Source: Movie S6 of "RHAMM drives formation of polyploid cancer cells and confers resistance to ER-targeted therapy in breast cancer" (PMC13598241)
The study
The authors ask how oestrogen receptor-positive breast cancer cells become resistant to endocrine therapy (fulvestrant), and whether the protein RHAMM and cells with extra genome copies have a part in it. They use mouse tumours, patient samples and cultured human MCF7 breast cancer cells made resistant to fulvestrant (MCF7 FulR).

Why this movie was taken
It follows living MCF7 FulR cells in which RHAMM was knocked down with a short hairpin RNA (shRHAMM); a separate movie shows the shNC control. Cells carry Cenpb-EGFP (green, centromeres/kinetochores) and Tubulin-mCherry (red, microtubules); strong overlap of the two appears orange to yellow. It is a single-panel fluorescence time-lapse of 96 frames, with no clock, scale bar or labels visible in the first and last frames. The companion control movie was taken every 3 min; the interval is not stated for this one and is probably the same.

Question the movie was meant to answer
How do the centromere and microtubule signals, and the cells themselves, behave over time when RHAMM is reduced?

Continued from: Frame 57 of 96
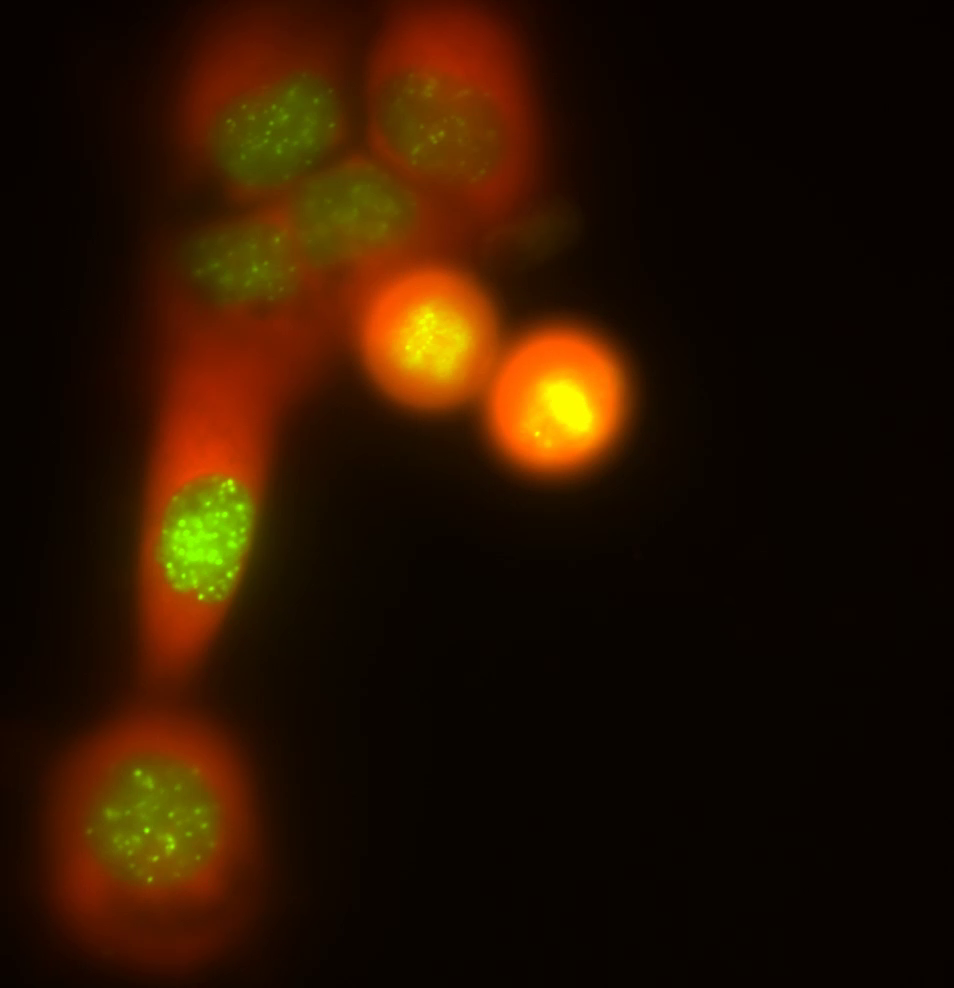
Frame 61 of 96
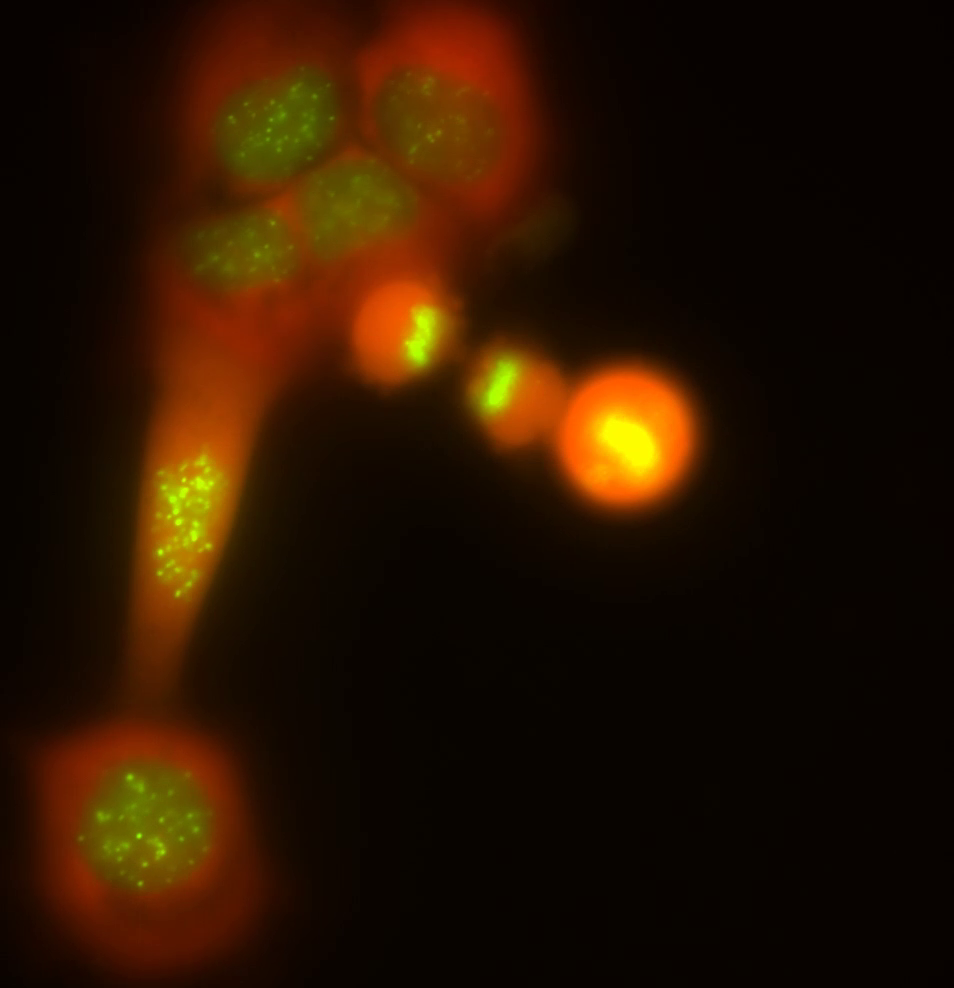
The central cell has carried its anaphase through and divided. Its two centromere sets, already parting at frame 57, stood well apart and matched in size by frame 58. The cell elongated by frame 59, its waist was narrowing by frame 60, and a furrow separated two daughter bodies by frame 61. This clean, symmetrical separation argues against cohesion fatigue. No centromeres visibly lag, so mitosis was long (about 165 min to anaphase at 3 min per frame) but bipolar. The dense sets now sit beside the cleavage site as cytoplasm bulges outward, and abscission is not yet shown.

The elongating daughter probably pushed the rounded neighbour aside, since that cell shifted along the division axis just as the dividing cell lengthened. The neighbour remains in mitosis, with its plate intact and its stragglers less distinct.

The narrow cell below the cluster opened its nuclear envelope between frames 59 and 60: diffuse CENP-B signal spread into the cytoplasm, tubulin entered the nuclear space, and discrete centromeres remained. It has started prometaphase while still elongated, so rounding is not yet complete.

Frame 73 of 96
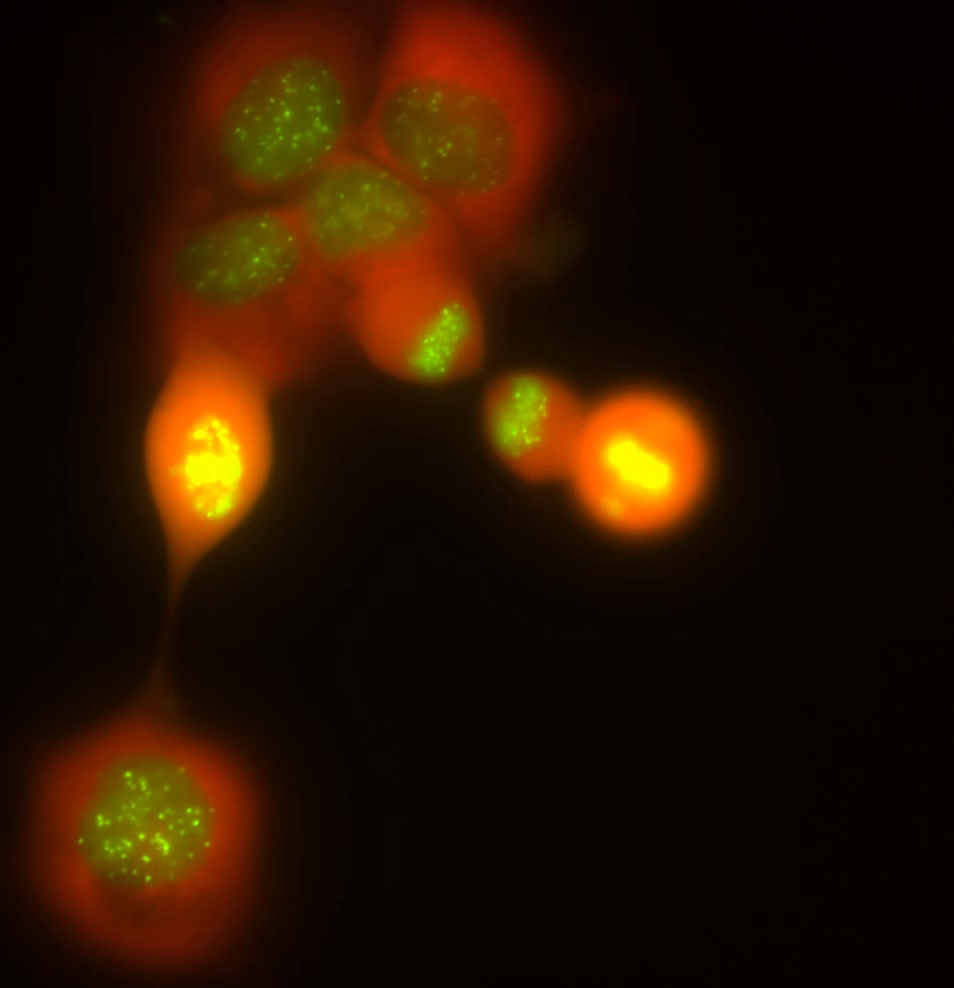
The narrow cell below the cluster is in prometaphase and has built what is probably a bipolar spindle. Its scattered centromeres drew together by frame 63, then by frame 69 resolved into a central plate with a group on each side. These flanking groups persist at frame 73, repeating the first divider's pattern of chromosomes lingering near both poles. Seeing it twice makes slow congression more plausible as a feature of these cells, though linking it to RHAMM still needs the control. The cell is rounding toward the cluster, drawing its far end into a thin process still attached to the lower cell.

The two daughters are returning to interphase. Their compact centromere sets spread into small nuclei with discrete spots in a diffuse CENP-B background, suggesting chromatin decondensation and nuclear envelope reassembly. The bodies look separate, but abscission cannot be resolved.

The neighbour has not entered anaphase, about 85 min after envelope breakdown at 3 min per frame. A faint off-plate signal may be an unaligned chromosome keeping its checkpoint active.

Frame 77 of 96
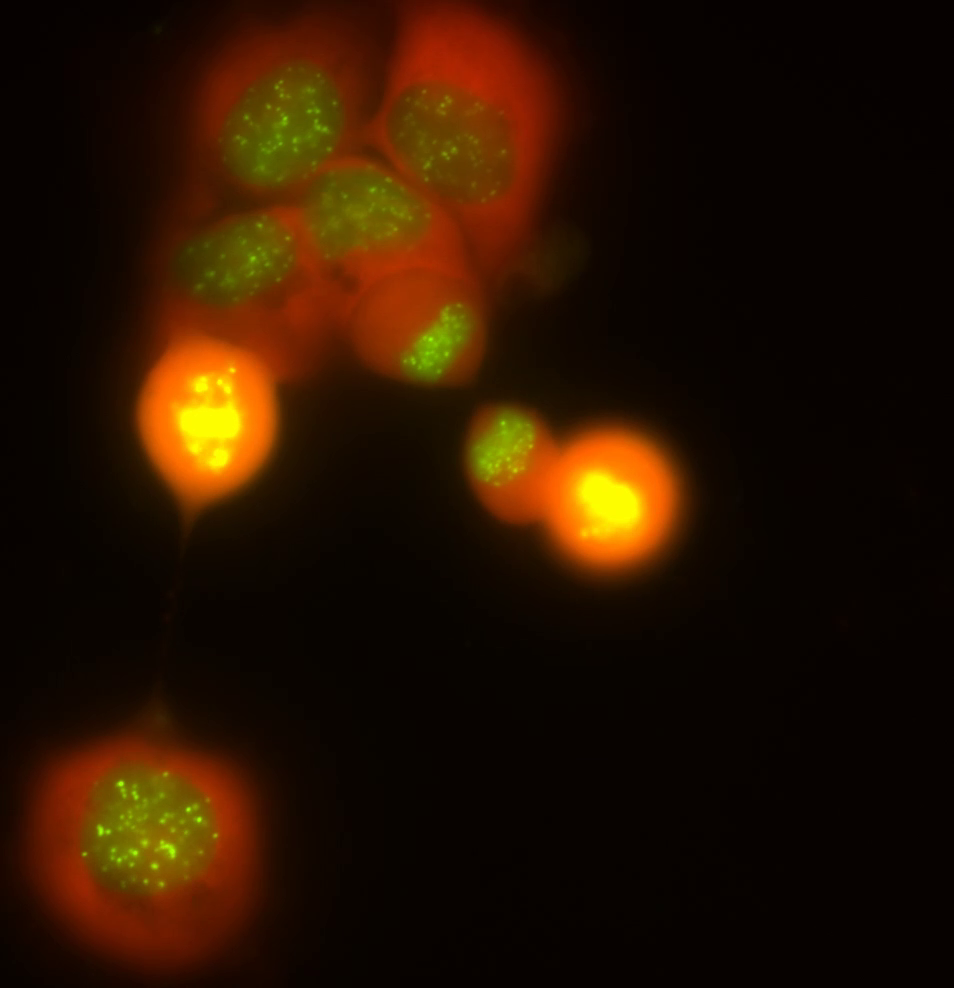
The rounded neighbour is still in mitosis because it probably has chromosomes left near one pole. The faint off-plate signal resolved into a small row of separate centromeres by frame 77, which strengthens the unaligned-chromosome reading and suggests that their earlier fading was partly a loss of focus. Such kinetochores could keep APC/C restrained about 95 min after envelope breakdown, if frames are 3 min apart.

The cell below the cluster has nearly finished rounding, shortening into a sphere while its trailing process thinned to a thread. Its plate became a compact bar across the spindle, but centromere groups remain on both sides, about 50 min into mitosis. Forces therefore align most chromosomes, while the polar ones lag. All three divisions now share this feature, although only the control can tie it to RHAMM.

The daughter touching the neighbour moved with it, so the two probably adhere. Its nucleus has become rounder, consistent with continued return to interphase.

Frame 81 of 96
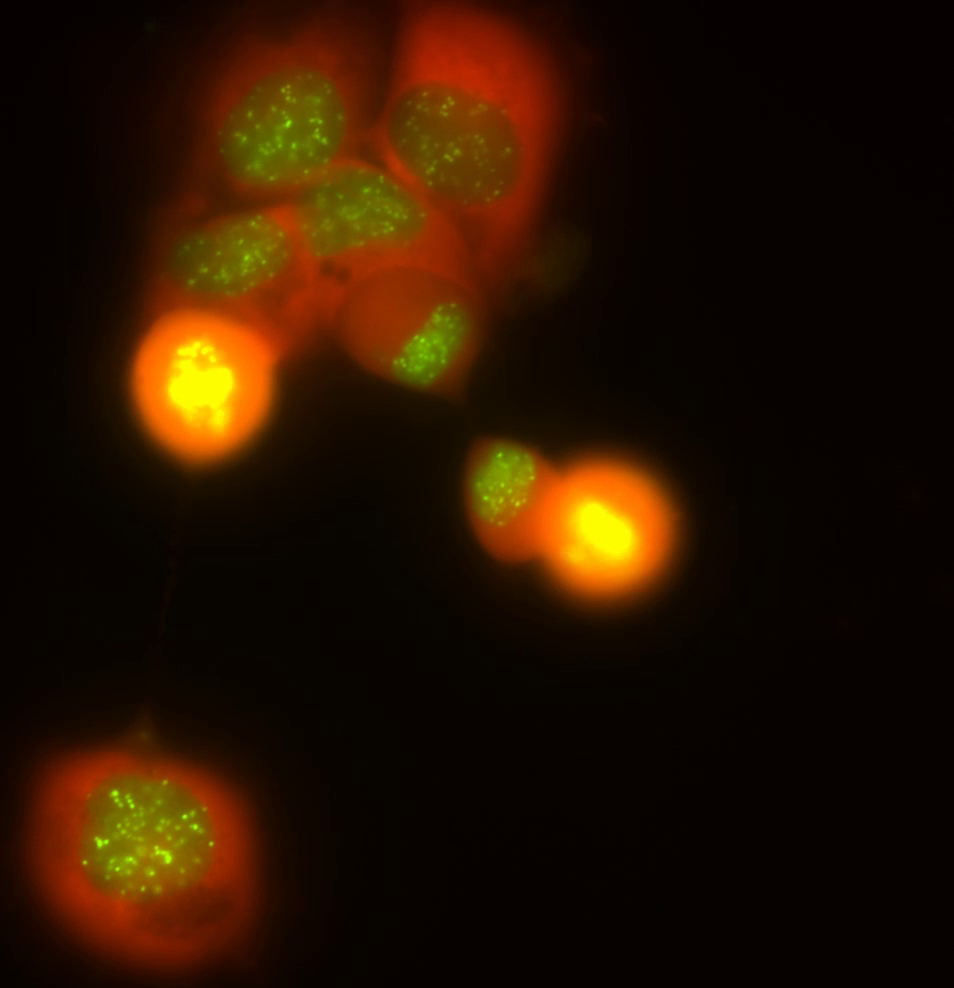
The two daughters are probably still joined by a thin intercellular bridge. As the outer daughter moved away with the rounded neighbour, its sister's near corner drew into a point aimed at it, with a very faint strand between them by about frame 79. Such tapering suggests tension on a shared connection, perhaps the midbody bridge, although a retraction fibre could look the same. In other cells, ESCRT-III cuts this bridge an hour or more after furrowing, so a link about 60 min later (at 3 min per frame) would not in itself indicate failed cytokinesis.

Neither mitotic cell has entered anaphase. The cell below the cluster became nearly spherical and its trailing thread faded, as expected when rounding completes. Its centromeres still flank the plate, about 65 min after envelope breakdown, though the groups now look less separate, either from congression or a tilting spindle. The neighbour keeps its bar at nearly 110 min; its off-plate row has blurred but not clearly joined the plate, so the checkpoint may still be active.

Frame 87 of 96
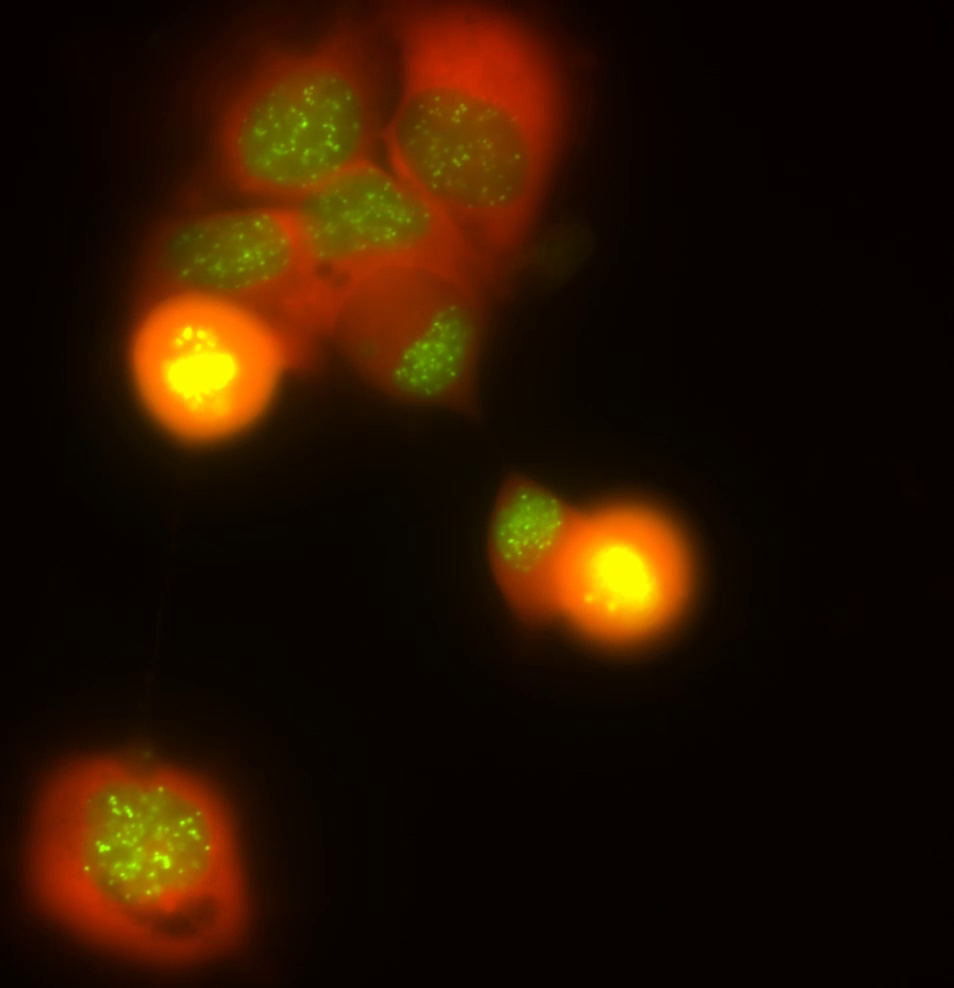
The two daughters probably still share a bridge under tension. As the outer one moved farther away with the rounded neighbour, its blunt near end also drew into a point by about frame 84, aimed at its sister's existing point. Matching tips favour a shared connection over a retraction fibre from one cell, and neither tip has recoiled as a cut bridge might, although abscission itself cannot be resolved.

The neighbour remains in mitosis about 125 min after envelope breakdown, at 3 min per frame. Its off-plate centromeres sharpened into discrete spots again, so their blurring at frame 81 was probably defocus, and they could still sustain the checkpoint.

The cell below the cluster has its plate back as a compact bar, so its spindle had probably tilted at frame 81. Centromeres remain distinct on the cluster-facing side but are fainter opposite, about 80 min into mitosis. Congression is therefore incomplete, with no anaphase.

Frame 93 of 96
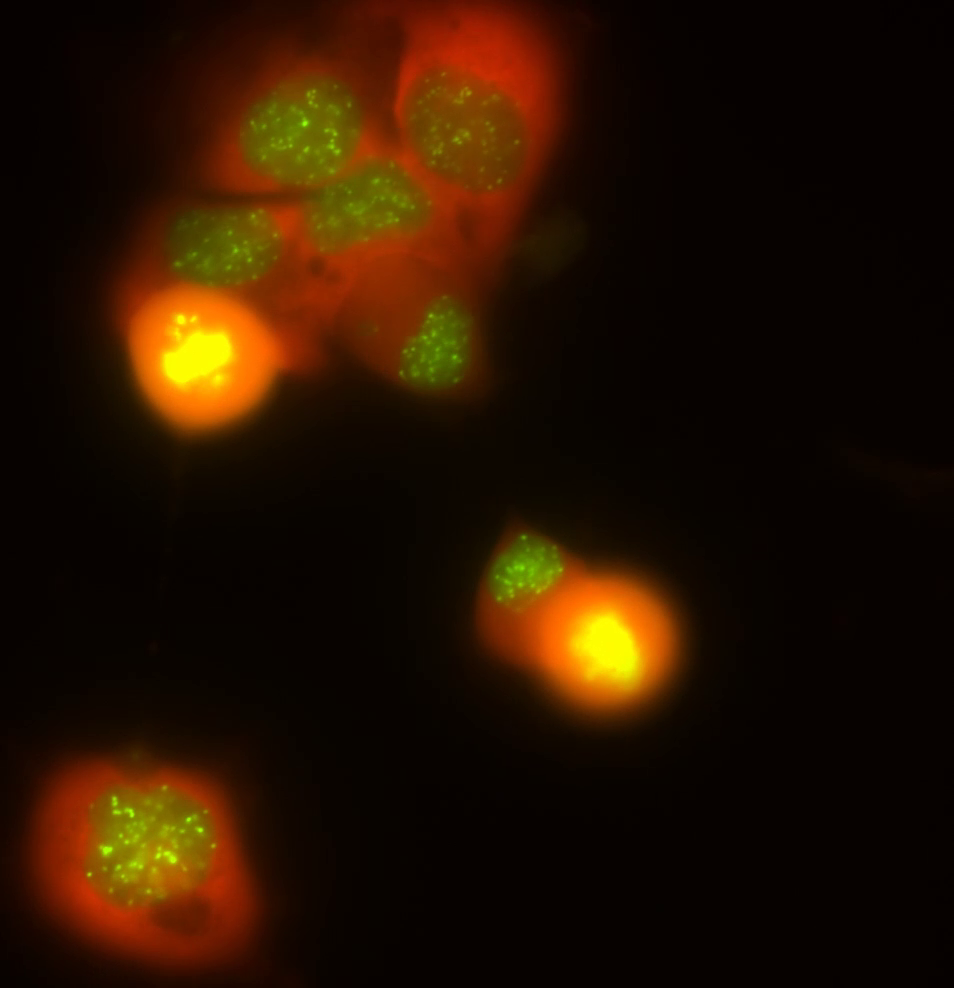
The two cells in mitosis are still held before anaphase, about 145 min after envelope breakdown for the rounded neighbour and 100 min for the cell below the cluster, if frames are 3 min apart. The neighbour's separate off-plate centromeres blurred after frame 87 and now merge with a broader, fuzzy-edged plate. They may be joining it, but spindle tilt or defocus would look the same, as happened before. The cell below the cluster keeps a dense, slightly rotated bar with clear centromeres still on its cluster-facing side, so at least some of its chromosomes probably remain unaligned and could keep the checkpoint on. The first divider waited even longer and still separated its centromeres, so these delays need not end in failed division.

The gap between the two daughters widened by about half as the outer one moved with the neighbour. The faint strand between them is no longer visible and the inner sister's point became blunter, so their bridge may have thinned, relaxed or been cut, although the outer daughter still keeps its tip.

The inner daughter also holds a small CENP-B patch apart from its main nucleus, in which one or two centromere-like spots resolve by frames 91 to 93. It could be a micronucleus holding a chromosome left out of the main nucleus.

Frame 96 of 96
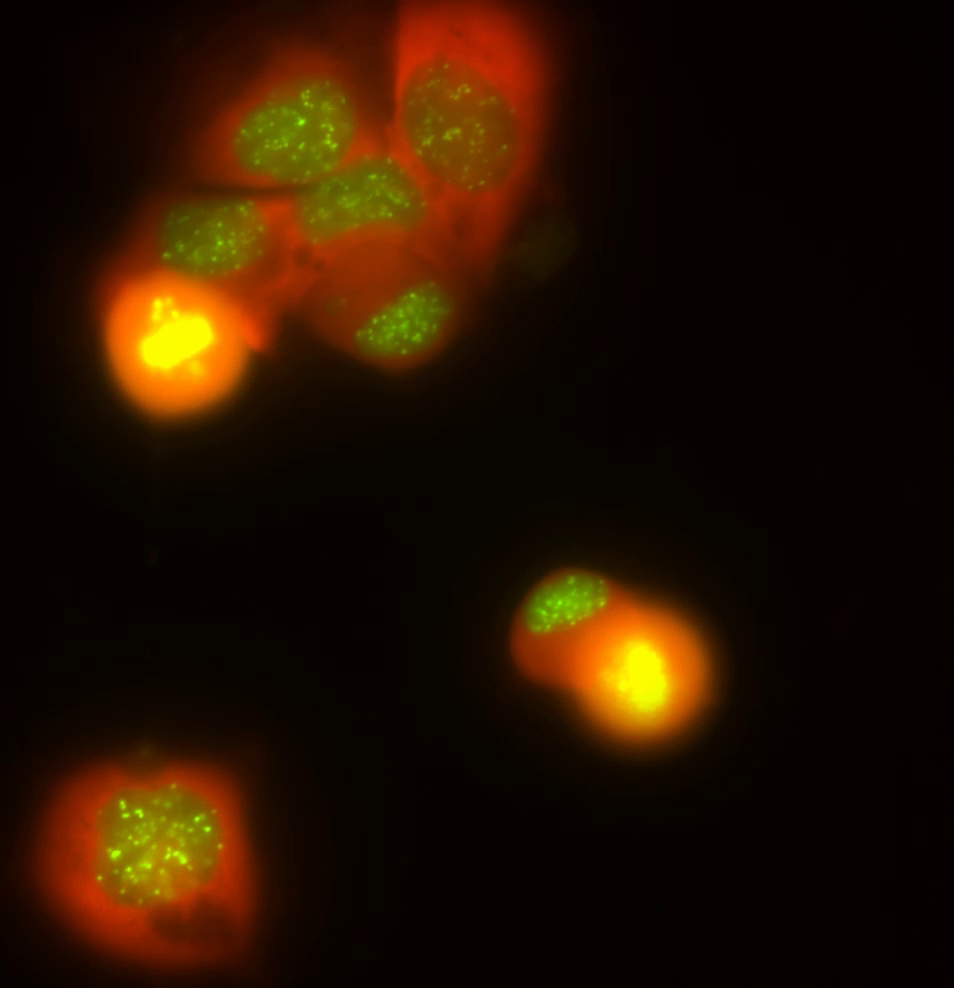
The two daughters have probably lost their connection. The outer daughter's pointed tip was still there at frame 94 but rounded off by frame 95. Its sister's corner also smoothed into a curve by frame 96, while its nucleus turned and shifted toward the cluster. Paired retraction fits a tether giving way, perhaps by abscission about 100 min after furrowing (at 3 min per frame). The cut itself is not visible, and a bridge already severed could look similar. The small CENP-B patch moved with the inner daughter's nucleus while the cluster nuclei barely shifted, so it probably belongs to this daughter and may be a micronucleus.

Both mitotic cells end the movie before anaphase, about 155 and 110 min after envelope breakdown. The neighbour's plate narrowed again with small centromere signals beside it, so the merging at frame 93 was probably tilt or defocus. The cell below the cluster keeps distinct off-plate centromeres.

These RHAMM-knockdown cells therefore form plates but take long to align their last chromosomes; one divided into two. The other two outcomes are unknown, and this movie alone cannot attribute the delay to RHAMM.

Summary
CENP-B-EGFP marks centromeres and Tubulin-mCherry marks microtubules and free tubulin, so together they report envelope breakdown, chromosome alignment and division. Alignment needs kinetochores attached to both poles; unattached ones keep the checkpoint on and block anaphase. Times assume 3 min per frame.

Three of eight MCF7 FulR shRHAMM cells entered mitosis: the central cell by frame 2, its neighbour around frames 44-45, and the cell below the cluster around frames 59-60. Each rounded up and gathered its centromeres into a plate, leaving some beside it. The central cell began separating its centromeres at frame 57, about 165 min after envelope breakdown, and had furrowed into two bodies by frame 61. The daughters re-formed nuclei and probably lost their connection around frames 93-96. The other two cells remained before anaphase at the end, about 155 and 110 min after breakdown. The remaining five cells, including the four packed in the cluster, stayed in interphase.

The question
This movie answers the question partly. With RHAMM reduced, cells can still form a plate (frames 13, 45, 77, 96), and one divided in two (frames 57-61), so the knockdown does not abolish bipolar mitosis. Off-plate centromeres lingered in all three mitoses (central cell to about frame 50, the other two to frame 96), consistent with slow congression and a prolonged checkpoint. No cell was seen to fail division or become binucleate, but two outcomes are unseen.

The companion shNC movie differs most in outcome. Its large multinucleate cell stays round from about frame 26 to 64, nearly two hours at its stated 3 min per frame, then bulges into at least three lobes (frames 65-67). These merge again by about frame 71 into one body with several nuclei. A second shRHAMM movie, with a cell-cycle reporter, also shows one cell dividing into two. Bipolar two-way division therefore contrasts with failed multipolar division, but the control cell already had several nuclei, so ploidy and RHAMM cannot be separated from these examples. Long mitosis occurs in the control too, so it cannot be assigned to RHAMM loss. The interval is assumed, defocus hides spindle detail, and the knockdown level is not shown.

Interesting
1. From frame 82, the cluster-side daughter has a small CENP-B patch apart from its main nucleus, with one or two centromere-like spots by frames 91-93. Over frames 93-96 it moves with that nucleus while the cluster nuclei barely move, and it weakly excludes tubulin in the last frames. It could be a micronucleus from a missegregated chromosome, although no laggard was seen at anaphase and earlier focus could hide its origin. Confidence is moderate that it belongs to this daughter, and low to moderate that it is a micronucleus. Confocal stacks with a DNA dye and lamin staining would test this.

2. Unaligned centromeres often sit near the spindle poles, on both sides in two cells. This could mean weak CENP-E-driven congression, which other work links to Aurora kinase activity at kinetochores and centrosomes [PMC12540731], poor correction of attachments, or simply aneuploid MCF7 behaviour. Confidence is moderate for the pattern and low for its cause. Staining for Mad1, CENP-E and Aurora A, with shRNA-resistant RHAMM rescue, would separate these.

3. The outer daughter travels with the mitotic neighbour (frames 77-96), away from its sister, and the connection seems to give way as the gap widens. In HeLa cells, tension on the bridge delays abscission rather than helping it [PMC9730121], so this pull could have postponed the cut, or finally broken the bridge. Confidence is moderate for adhesion and low for the effect. E-cadherin and midbody reporters, with adhesion blocked, would test it.

